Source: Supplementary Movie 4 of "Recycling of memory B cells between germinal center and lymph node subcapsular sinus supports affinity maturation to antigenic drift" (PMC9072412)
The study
The authors immunize mice in the foot or hock with NP-CGG and follow activated B cells in the draining popliteal lymph node, asking where cells that emerge from germinal centers go and which guidance cues they use. The subcapsular sinus (SCS) is the space where incoming lymph arrives. ACKR4 is a non-signaling chemokine receptor on the SCS ceiling endothelium that binds CCL19 and CCL21.

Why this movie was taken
It shows the SCS region of a lymph node lacking ACKR4 (Cγ1Cre mTmG ACKR4-/- mouse), 8 days after immunization, by intravital multiphoton microscopy under anesthesia. Green: eGFP-positive B cells (Cγ1Cre-dependent). White: eGFP-positive B cells that were tracked. Blue: CD169 antibody on SCS macrophages, which line the SCS floor. Red: mTomato-expressing stroma. Thin lines are tracks; the color bar reads "Displacement X". Single panel. Printed clock 0:00:00 to 0:44:35 (h:min:s), about 36 s per frame over 76 frames. Scale bar 70 µm.

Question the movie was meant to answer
Without ACKR4, how do the tracked B cells move relative to the SCS and the lymph node parenchyma?

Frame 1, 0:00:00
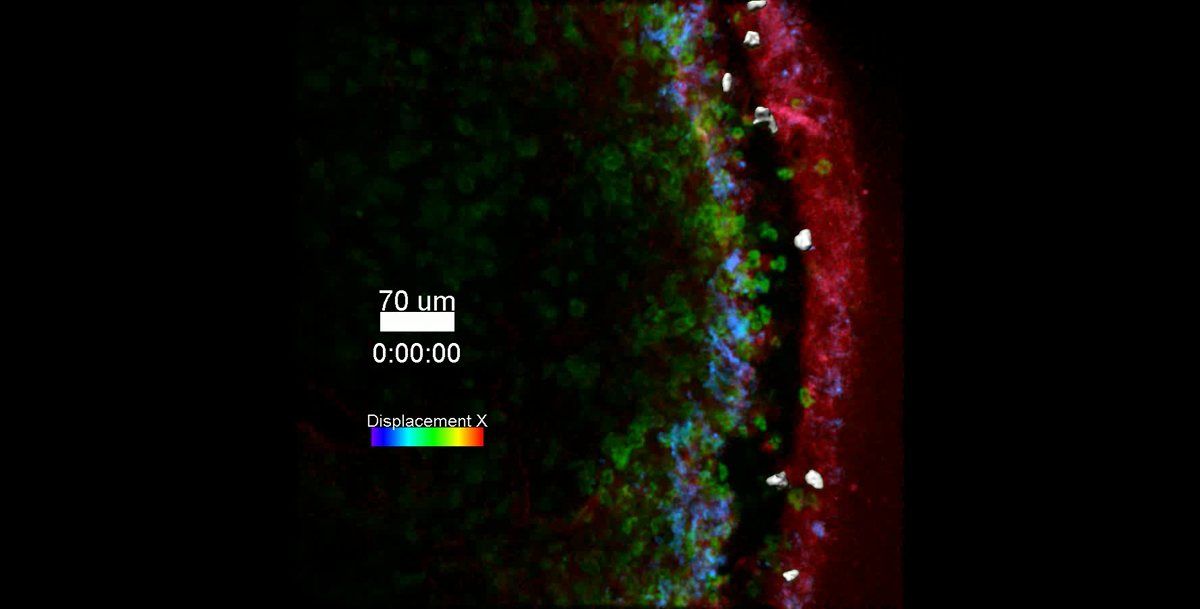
This is the edge of a draining popliteal lymph node, where lymph enters the subcapsular sinus between an outer endothelial ceiling and a floor lined by macrophages that capture antigen. CD169 marks that floor as a ragged band, and mTomato-expressing stroma marks the ceiling and capsule side. The dark gap between them, roughly 40-60 µm wide, is the sinus lumen. Cγ1Cre switches activated B cells and their descendants from mTomato to membrane eGFP, so many appear as rings. The label alone does not separate germinal center, memory and plasma-lineage cells.

Normally, ACKR4 scavenges CCL19 and CCL21. In other work, nodes of ACKR4-deficient mice have CCL21 gradients swamped by excess CCL21, and dendritic cells leave the sinus late; ACKR4 on the ceiling and in the skin that drains to the node may both matter, since modelling reproduced the flattening only when skin ACKR4 was lost too [PMC5602158]. This mouse lacks ACKR4 everywhere, so the movie tests whether B cells in the sinus can still find their way in.

At day 8, eGFP-positive B cells already occupy both sides of the floor: many lie in the parenchyma, and bright clusters sit against the floor's lumenal face. Most of the tracked cells lie on or near the ceiling, across the lumen from the parenchyma. One frame cannot show whether they arrived by lymph or crossed the floor outward, nor where they will go.

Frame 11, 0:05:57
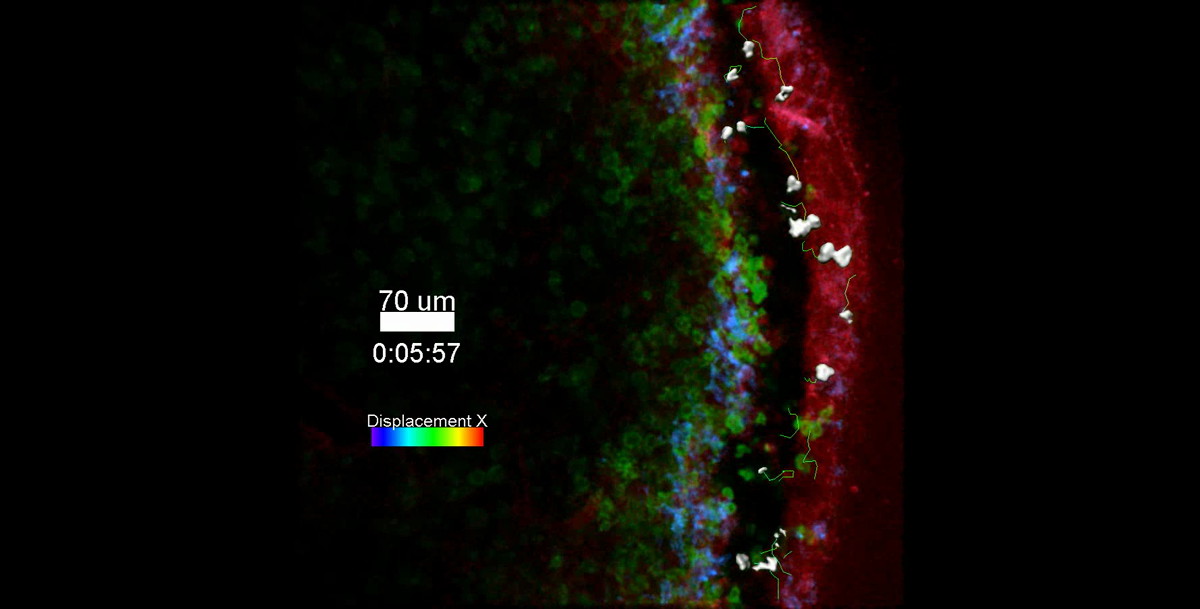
The B cells in the sinus are mostly crawling along the ceiling rather than heading into the parenchyma. Two upper cells each travelled about 60 µm in roughly six minutes, near 10 µm/min, following the ceiling, while several lower cells moved the opposite way along the same wall. Opposed directions and bent, looping paths suggest active motility over passive carriage by lymph. Activated T cells crawl on the sinus floor at about 12 µm/min, and continue to crawl in the sinus without integrins or chemokine signalling [PMC7048855], so such crawling need not depend on the missing cue.

Some cells shifted outward onto the ceiling. Leaving it is also possible: one near the top moved about 20 µm into the lumen toward the floor, then stalled, and in the last minute one near the bottom crossed nearly 30 µm of lumen toward the floor. No tracked cell has crossed the CD169-positive layer. Lower down, several cells gathered at the ceiling; eGFP cells remain there after their tracking ends, so they have not left.

This fits a flattened CCL19/CCL21 gradient that permits movement without directing it inward, though six minutes cannot establish that, and there is no ACKR4-sufficient comparison here. Untracked B cells still cluster on the floor's lumenal face.

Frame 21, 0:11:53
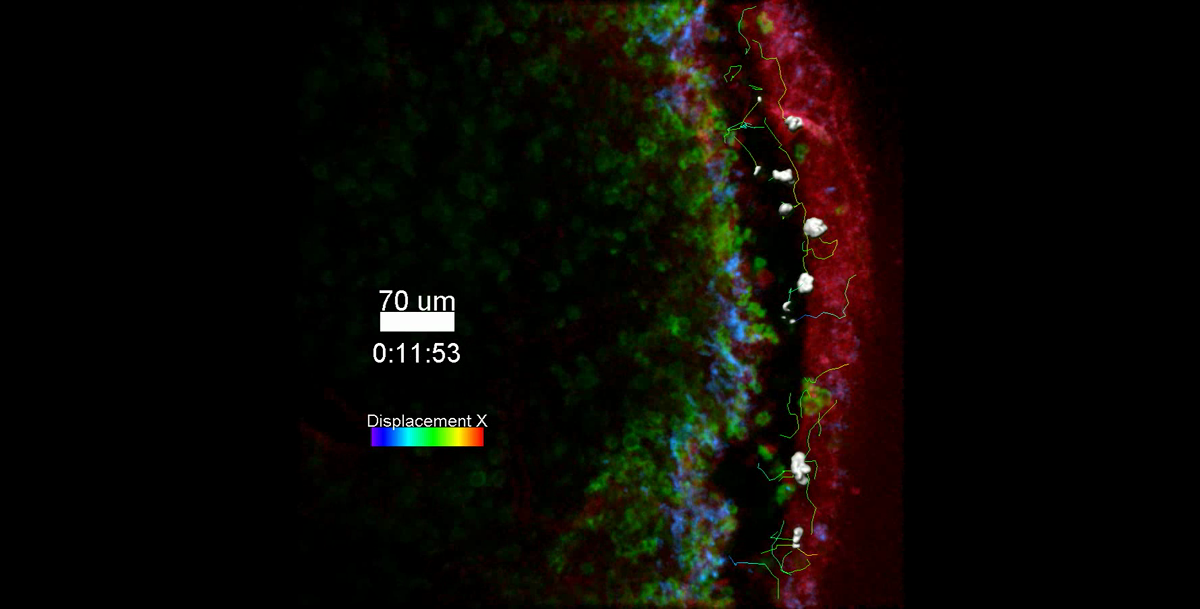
The B cells can leave the ceiling, but they still do not enter the parenchyma. One cell lying well out on the ceiling turned and moved about 50 µm inward, reaching the lumen edge. Near the bottom, the cell that had crossed most of the lumen crept only about 10 µm further, to the lumenal face of the CD169-positive floor, and lingered there for several minutes until its tracking stopped; nothing shows it passing between the macrophages. Two cells that had been beside the upper floor instead moved back into the lumen in diverging directions, one of them probably the cell noted earlier as stalled.

Other cells kept to the ceiling: one crawled about 55 µm along it, while a neighbour looped outward and returned. Excursions toward the floor followed by reversal suggest that motility is intact and that what is missing is a sustained inward bias, as expected if unscavenged CCL19 and CCL21 flatten the gradient. Failed adhesion or passage at the floor could look similar, and tracks that end may reflect cells leaving the imaged depth.

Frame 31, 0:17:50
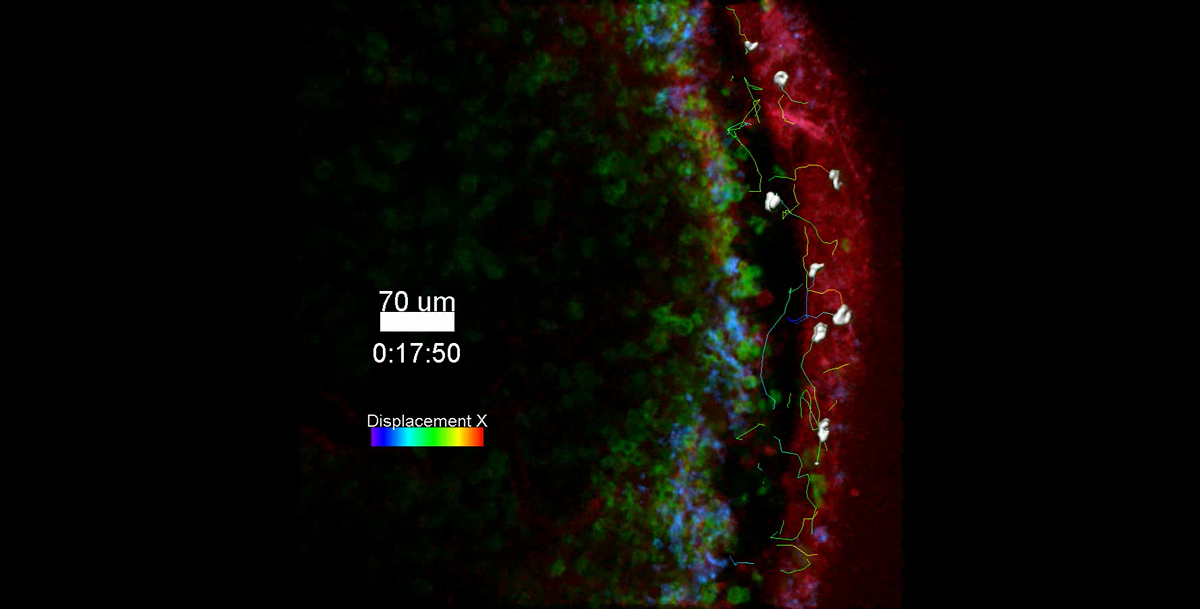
The sinus B cells explored the lumen again, and most of those still tracked ended on the ceiling. The cell that had come about 50 µm inward by the last note turned back, regained the ceiling and crawled along it. A neighbour went the other way, crossing the lumen and running along the lumenal face of the CD169-positive floor, then veering slightly outward as its tracking stopped. It covered roughly 100 µm in about four minutes, fast enough that lymph flow may have helped. Lower down, another cell moved off the floor into the lumen.

Two ceiling cells meanwhile shifted about 35-50 µm outward. No tracked cell visibly passed between the macrophages. Reaching the floor therefore does not by itself commit a cell to entry, which strengthens the idea that inward guidance is missing, although weak adhesion or an entry block at the floor remains possible.

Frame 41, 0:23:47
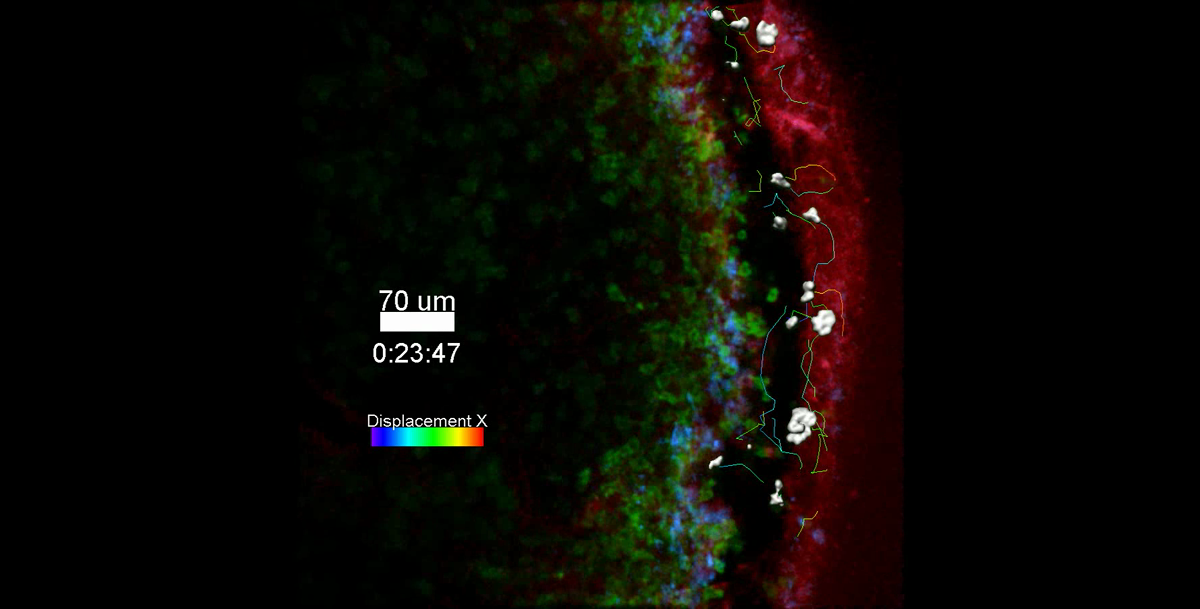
The sinus B cells are still patrolling the lumen and ceiling without committing inward. The upper cell that had shifted outward reversed, travelling about 50 µm back to the lumen edge and nearly closing a loop. Its neighbour crawled about 50 µm along the ceiling in an arc, while another cell climbed from the lower ceiling to join a group there. Farther down, several cells gathered at the ceiling's lumenal edge and were still together at the end; their rendered surfaces merge, so an exact count is unreliable.

One lower cell did cross, moving about 45 µm to the margin of the CD169-positive floor, then barely advanced over the last two minutes. The frames do not show it passing the macrophages. Outward shifts are therefore reversible, and cells can reach the floor, consistent with motility without sustained guidance. Unscavenged chemokine may also favour lingering at the ceiling, but adhesion or cell-cell contact could explain the gathering equally well.

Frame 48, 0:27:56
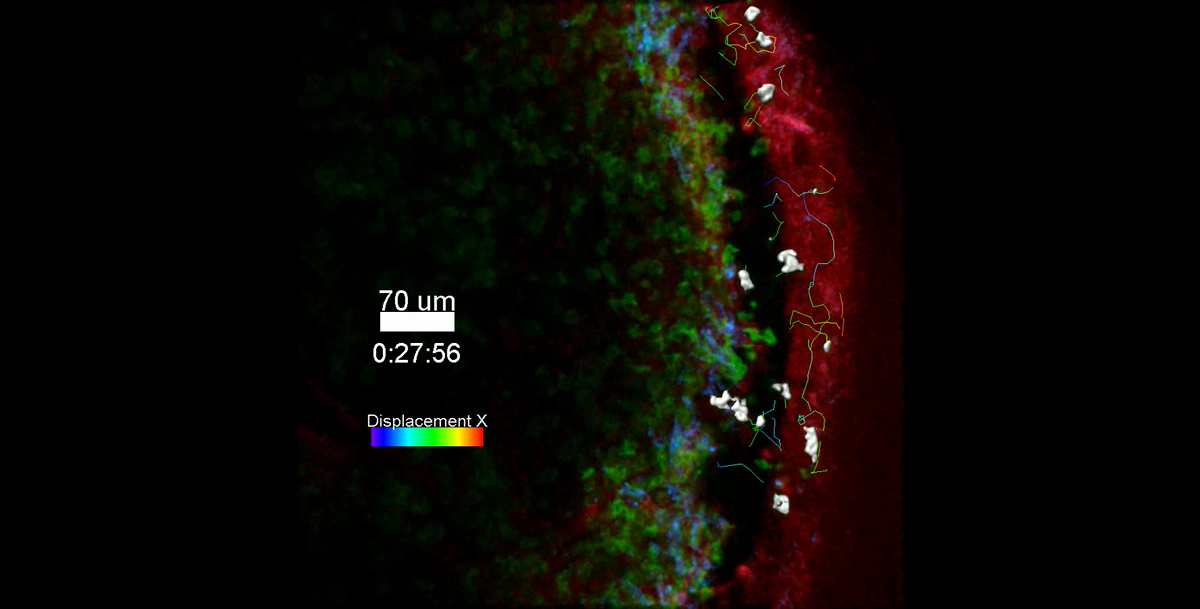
The sinus B cells' gathering on the lower ceiling proved transient. It loosened and broke up over about three minutes, leaving one elongated cell crawling along the ceiling and another at its lumenal edge. This weakens stable cell-cell adhesion as the explanation and favours brief contacts among motile cells.

The clearest inward behaviour is at the lower floor. The cell that had stopped at the macrophage margin lost its tracking within one frame; eGFP cells already crowd behind the band, so entry and loss from the imaged depth cannot be told apart. Tracked cells near the floor's lumenal face formed a group that edged inward, and by the end it touches the CD169-positive layer where the macrophage band looks thin. Some may be newly picked up by tracking, so I cannot say all came from the ceiling. Both sinus walls also shifted about 15 µm inward across the field, probably a change in imaged depth, so part of this approach may be apparent. Farther up, another cell stretched along the floor for a minute or more, then shortened and stayed lumenal.

Meanwhile one ceiling cell crept about 25 µm outward. Cells thus reach and contact the floor without ACKR4, yet movement remains divided between directions, still consistent with weak inward guidance.

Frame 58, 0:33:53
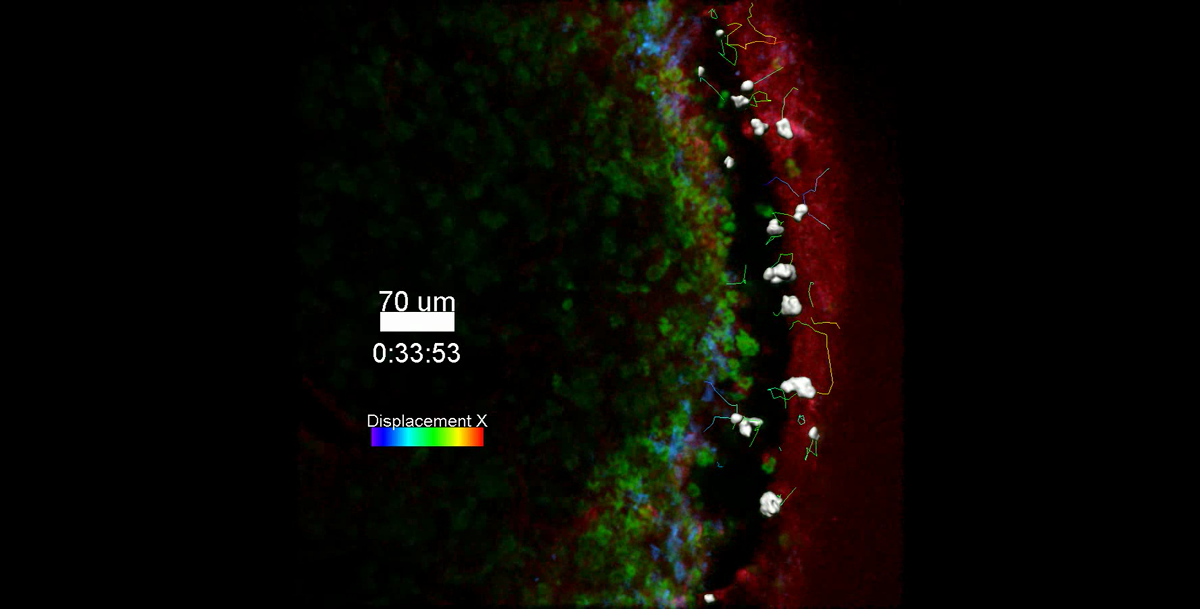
Inward movement by the sinus B cells now has two outcomes: a few reach the macrophage floor, while most stop at the ceiling's lumenal edge. From the group probing the thin part of the lower CD169-positive band, two cells moved inward and diverged, one to the macrophages on either side of the thin stretch rather than through it. Both overlie CD169-positive material when last tracked, within about a minute of each other. They are the best candidates for entry so far, but tracking has never extended past a fixed line that here runs along or through the floor, and eGFP cells crowd behind it, so the ends of these tracks show neither entry nor its absence. Their companions stayed lumenal, ending roughly 20 µm from the band.

At the ceiling, one outlying cell crawled about 40 µm along it, turned inward and met a cell looping back from the lumen. Lower down, the elongated cell crawled about 45 µm to join a neighbour. Several others now line the ceiling's lumenal edge.

So loss of ACKR4 probably makes inward travel inefficient rather than impossible; perhaps residual chemokine or random search brings some cells to the floor. Without an ACKR4-sufficient comparison, that remains a guess.

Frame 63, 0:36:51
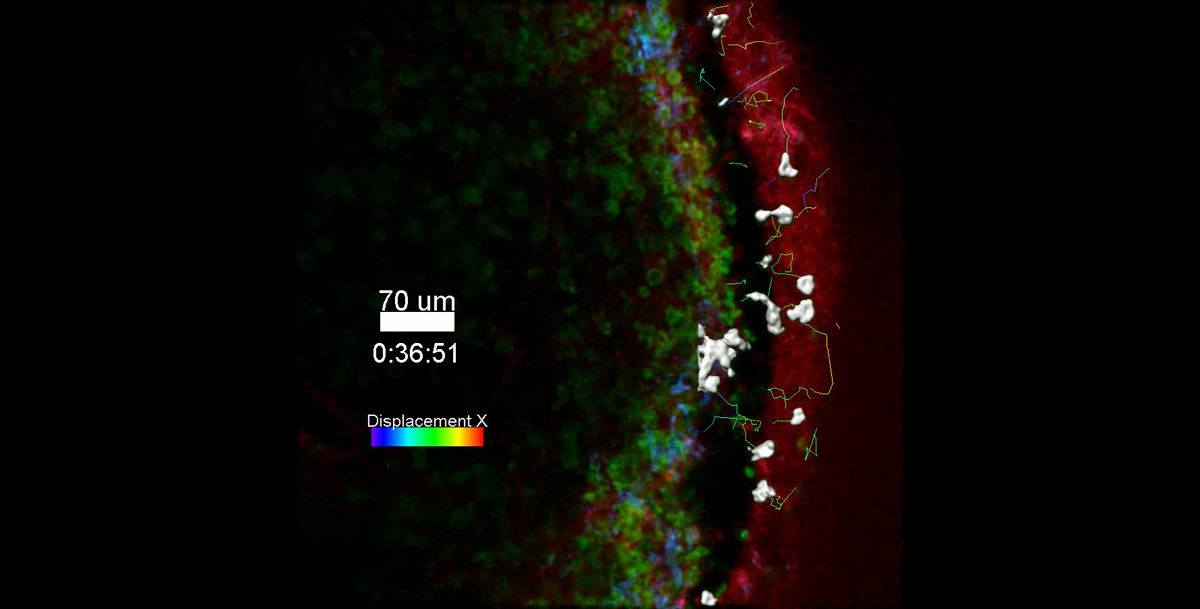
The sinus B cells are mostly turning back or moving outward again, while both sinus walls themselves shift roughly 15 µm inward across the field in three minutes. The group at the lower floor dispersed: one cell left the stretch beside the thin CD169-positive band, elongated, and moved just under 30 µm, about half of it outward, to meet the ceiling's lumenal edge as that edge came inward. Nearby, another crawled steadily about 25 µm from the lumen onto the ceiling, and two cells farther up also shifted outward. Contact with the macrophage floor is thus reversible even after several minutes of probing.

Inward movement continues in a minority. An upper cell left the ceiling and travelled about 25 µm into the lumen, then slowed, though part of that matches the walls' shift. Two cells with merged surfaces now stretch from the middle ceiling toward the floor.

The large tracked mass at the floor is not an influx: it appears in one frame over untracked eGFP cells already sitting there, and its straight cut edge lies on the line that tracking never passes. No tracked cell is seen in the parenchyma, but cells beyond that line are not tracked, so this supports weak inward guidance only modestly.

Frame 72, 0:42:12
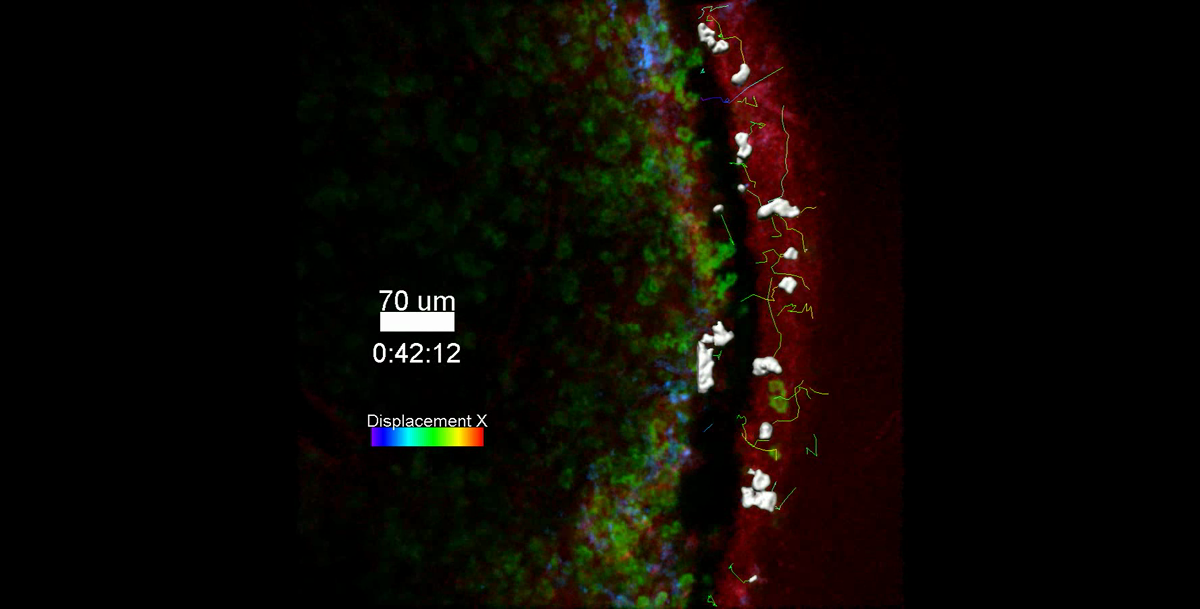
The sinus B cells still explore both ways: one reaches the floor, while others return to the ceiling. The upper cell that had slowed in the lumen advanced another 20 µm to the lumenal edge of the floor within two minutes, lingered, and then its tracking ended. It was last seen about 10 µm or more short of the clear CD169 signal, but at the inner limit of tracking, so whether it went on to enter is unknown.

The two cells with merged surfaces separated; one withdrew about 25 µm from the lumen onto the ceiling, while the other crawled roughly 35 µm along it. The ceiling edge meanwhile moved more than 10 µm inward, so some of this return is the wall reaching the cell. An upper and a lowermost cell also moved outward onto the ceiling. Lower down, eGFP-positive cells persist on the ceiling after tracks there end, so a lost track need not mean entry.

The tracked mass at the floor shrank but kept its cut edge, so this is not evidence of entry. Motility clearly persists without ACKR4; weak inward guidance remains the likeliest reading, with a barrier at the floor not excluded.

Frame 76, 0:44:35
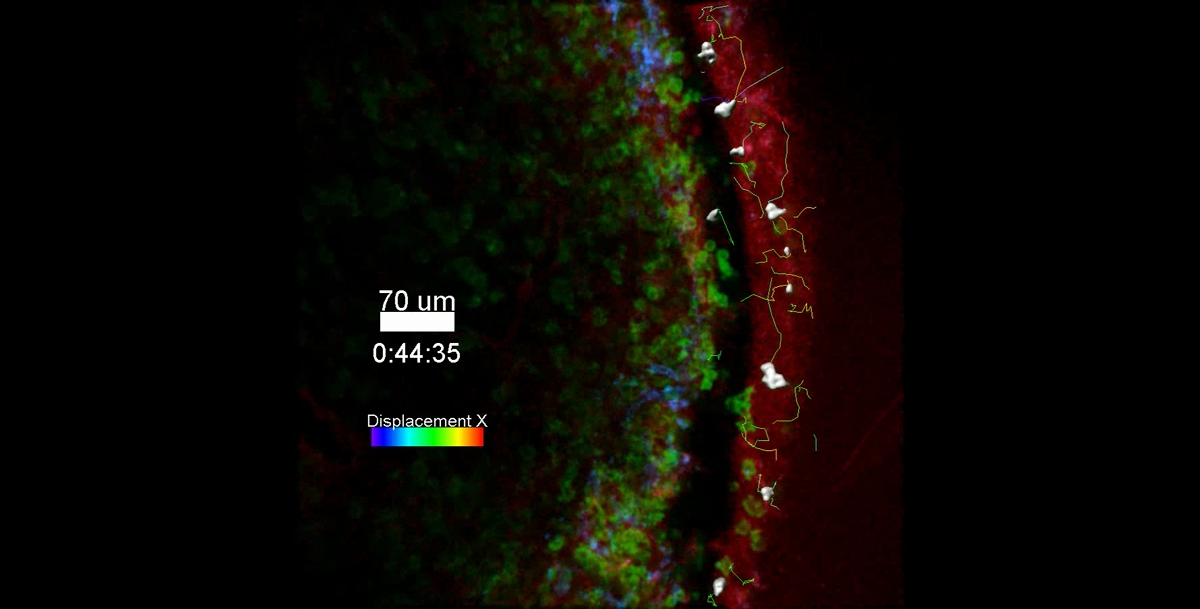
The sinus B cells finish as they began, mostly crawling on the ceiling or at its lumenal edge, with no visible entry into the parenchyma. An upper cell crawled about 30-35 µm along the ceiling in just over two minutes, ending at the lumen edge. Lower down, one of a touching pair stretched into the lumen, and an eGFP cell sits at that edge after the pair's tracking splits. Another cell still in the lumen hardly advanced toward the floor.

When the cut-edged tracked mass disappears, eGFP cells remain on the floor's lumenal face, confirming that its loss was not entry. Ring-shaped eGFP cells likewise persist on the lower ceiling after losing their tracks.

Over 45 minutes, then, motility persists without ACKR4 while inward travel is intermittent and reversible. That fits a flattened CCL19/CCL21 gradient, and resembles activated T cells in the sinus, which wander without chemokine signals but need them to leave it [PMC7048855]. Attributing it to ACKR4 requires an ACKR4-sufficient comparison. Because tracking stops at a fixed line along or through much of the floor, a few unseen entries cannot be excluded, nor can a barrier there.

